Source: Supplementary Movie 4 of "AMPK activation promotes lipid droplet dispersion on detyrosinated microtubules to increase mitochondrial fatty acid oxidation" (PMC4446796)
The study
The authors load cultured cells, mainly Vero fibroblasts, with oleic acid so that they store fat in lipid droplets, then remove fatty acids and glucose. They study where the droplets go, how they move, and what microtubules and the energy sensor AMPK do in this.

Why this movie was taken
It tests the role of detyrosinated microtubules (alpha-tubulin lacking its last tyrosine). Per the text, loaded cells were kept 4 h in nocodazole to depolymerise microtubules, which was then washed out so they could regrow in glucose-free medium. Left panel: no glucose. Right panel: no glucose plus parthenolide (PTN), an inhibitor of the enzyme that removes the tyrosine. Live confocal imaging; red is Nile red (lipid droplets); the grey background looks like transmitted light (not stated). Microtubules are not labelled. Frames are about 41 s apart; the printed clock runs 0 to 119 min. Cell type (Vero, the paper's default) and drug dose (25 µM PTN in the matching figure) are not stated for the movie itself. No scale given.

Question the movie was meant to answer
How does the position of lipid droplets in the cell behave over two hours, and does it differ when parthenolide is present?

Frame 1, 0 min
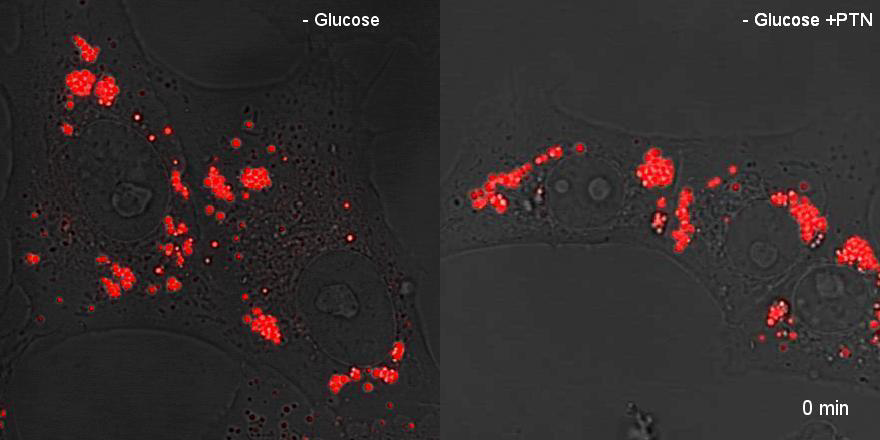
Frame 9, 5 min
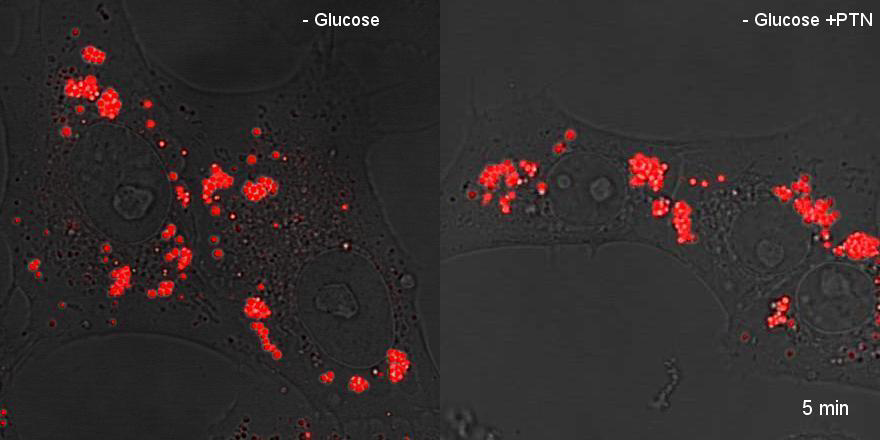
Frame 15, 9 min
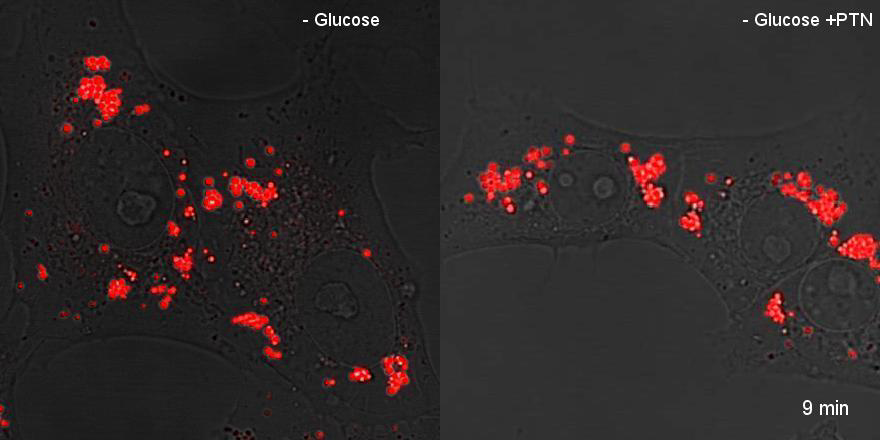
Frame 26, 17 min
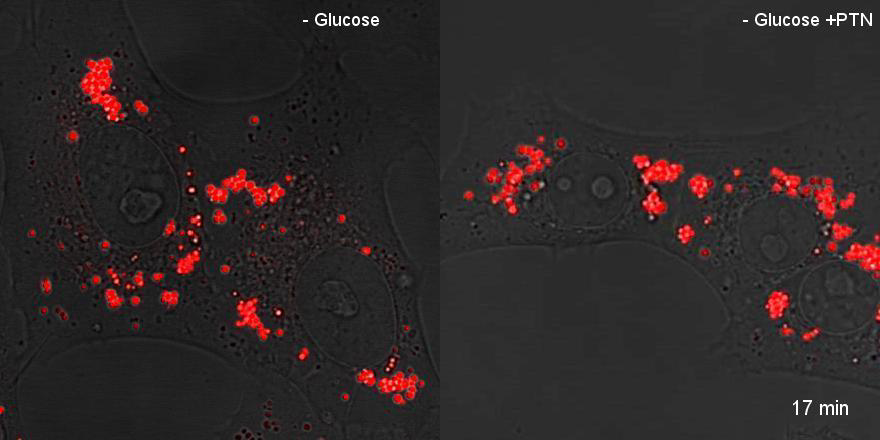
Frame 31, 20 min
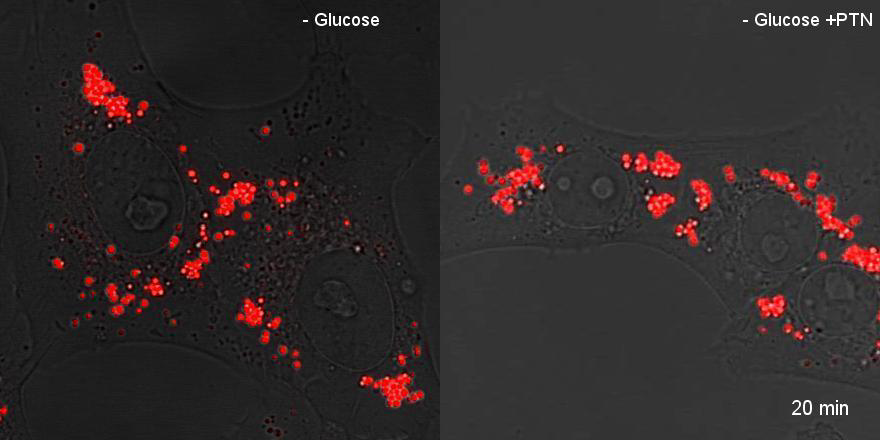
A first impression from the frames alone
The stretching axis of one store turns from across the cells to along the side of the upper nucleus. Early on this fat lies as side-by-side clumps or an oblique row (0 to about 27 min). After a compact phase (about 30 to 40 min) its repeated stretches mostly run along the side of the upper nucleus: near 54, 65, 71 (a straight file), 84, 91, 102 and 112 to 115 min. Random tugging would give no persistent axis. A microtubule array becoming aligned during regrowth could set it. So could squeezing between the advancing upper cell and the granular zone. The notes describe the single events but not the common axis or its change.

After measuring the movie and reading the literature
One fat-droplet clump changes shape after others merge
In one cell, fat-droplet clumps that began side by side merged and then drew out into a file roughly parallel to the neighbouring nucleus for about half an hour, but four of seven other clumps also changed direction, two of them with the inhibitor present, so the turn is not evidence of a newly aligned microtubule track.

First, what is missing: tubulin is not labelled, no other movie shows washout, and this is one store in one cell. The cause cannot be tested here.

What is seen. The fat between the two nuclei, in the panel without parthenolide, lies across the image at first (6 deg, R 0.91, 0-27 min), is compact without a stable axis from about 30 to 54 min, then stands nearly upright (100 deg, R 0.93, 54-80 min), including the straight file at 71 min. Against the upper nucleus's edge it is nearly perpendicular at first and nearly parallel from about 54 to 92 min, within 30 deg in every frame from 64 to 92 min. Six of seven late elongations lie between 73 and 117 deg.

Two parts of the claim fail. The early direction is not the stretching of one store but the layout of two or three clumps that later merge. And alignment with the nucleus does not last: after 92 min the axis is 35 to 40 deg off the edge and depends on the window.

The argument that random tugging gives no persistent axis does not hold. Shape decays over about 24 min, and a null with that memory and no preferred direction matches the late consistency in 14% of runs. Static stores, including those in nocodazole, hold an axis almost perfectly (4 of 4).

Specificity is weak. Two of four other control stores and two of three parthenolide stores turn by at least 45 deg. In other, fixed cells parthenolide largely removes detyrosinated microtubules. The store near the lower nucleus already ran near 115-134 deg from the start. Droplet steps show no direction at 54-80 min, and a planted control shows that the test would find 5-px steps made by a quarter of droplets, not by a tenth.

Against my reading: this turn, 88 deg, exceeds six of the seven others, is uncommon under the null (1.4%), and the 64-80 min alignment is tight. Blob counts rise again late, so merging alone is too simple. Squeezing by the sliding upper nucleus fits only with a lag.

I favour merging and slow reshaping in a narrow strip (inferred, about 70%). A sparse or brief microtubule guide is not excluded.

The paper prints this field in Supplementary Fig. 5b without comment on this store and shows droplet rows on detyrosinated microtubules in fixed cells (Fig. 4c). Five searches found no paper on the axis of droplet stores. What is new is one measured axis, of low interest.

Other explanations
1) Microtubules becoming aligned in regrowth and setting the axis, about 12%.
For: within the regrowth period; rows of droplets on detyrosinated microtubules in fixed starved cells (Fig. 4c) and perinuclear rings at 1.5 h.
Against: alignment with the nucleus lost after 92 min; the 'mid' store near the lower nucleus ran at 115-134 deg in 7 of 8 windows from the start; 2 of 3 PTN stores turn.
Step test, now with a planted control: droplet steps at 54-80 min have no direction in the store (n 229, R 0.02) or round it (n 129, R 0.02). The same test finds 5-px steps along 100 deg when 25% of droplets make them, but not 10%; for 10-px steps it needs 50%. Sparse or fast runs are therefore not excluded. Tubulin cannot be tested here.

2) Squeezing by the upper nucleus and cell, about 15%.
For: nucleus-to-store gap falls from 45 px (0-20 min) to 20 (40-54), just before the file.
Against: alignment peaks while the gap is widening (29 px at 64-80); the store is roundest when it is small. A lag is possible; one event only.

3) Chance with slow shape memory as the whole account, about 3%: late R ordinary (14%), turn less so (1.4%).

4) Measurement artefact: very unlikely for the turn, likely for any precise axis after 92 min.

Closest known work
Nearest: PMC4446796 (source, opened): same movie, dispersal, and rows on detyrosinated microtubules in fixed cells. Left as new: only the measured axis of one store over time.
PMC3692517 (opened by passages): nocodazole leaves clusters tight but impairs their dispersal; no orientation.
PMC5093320 (opened by passages): in fly epidermis microtubule alignment follows cell shape, with zipping along borders at shallow angles; makes rival 1 plausible; no droplets.
PMC7184029, PMC7173978 (spastin) and PMC9527339 (review): search openings only.
Five searches gave no paper tracking the axis of a droplet store.

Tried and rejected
First nuclear ellipse fit collapsed after mid-movie; refitted, and its lagged gap correlations dropped. Single-blob tracker jumped between clumps early; replaced by a fixed window. My first count of turning stores included the lower-left control; with fixed windows and a threshold it does not qualify (33 deg). Step test first lacked a control: one window of 12 reached p 0.02 in the store and two round it reached 0.02-0.04, on changing axes, as expected with 12 tests. Two PTN trackers settled on one store and count once. Movies 2 and 5 only viewed.

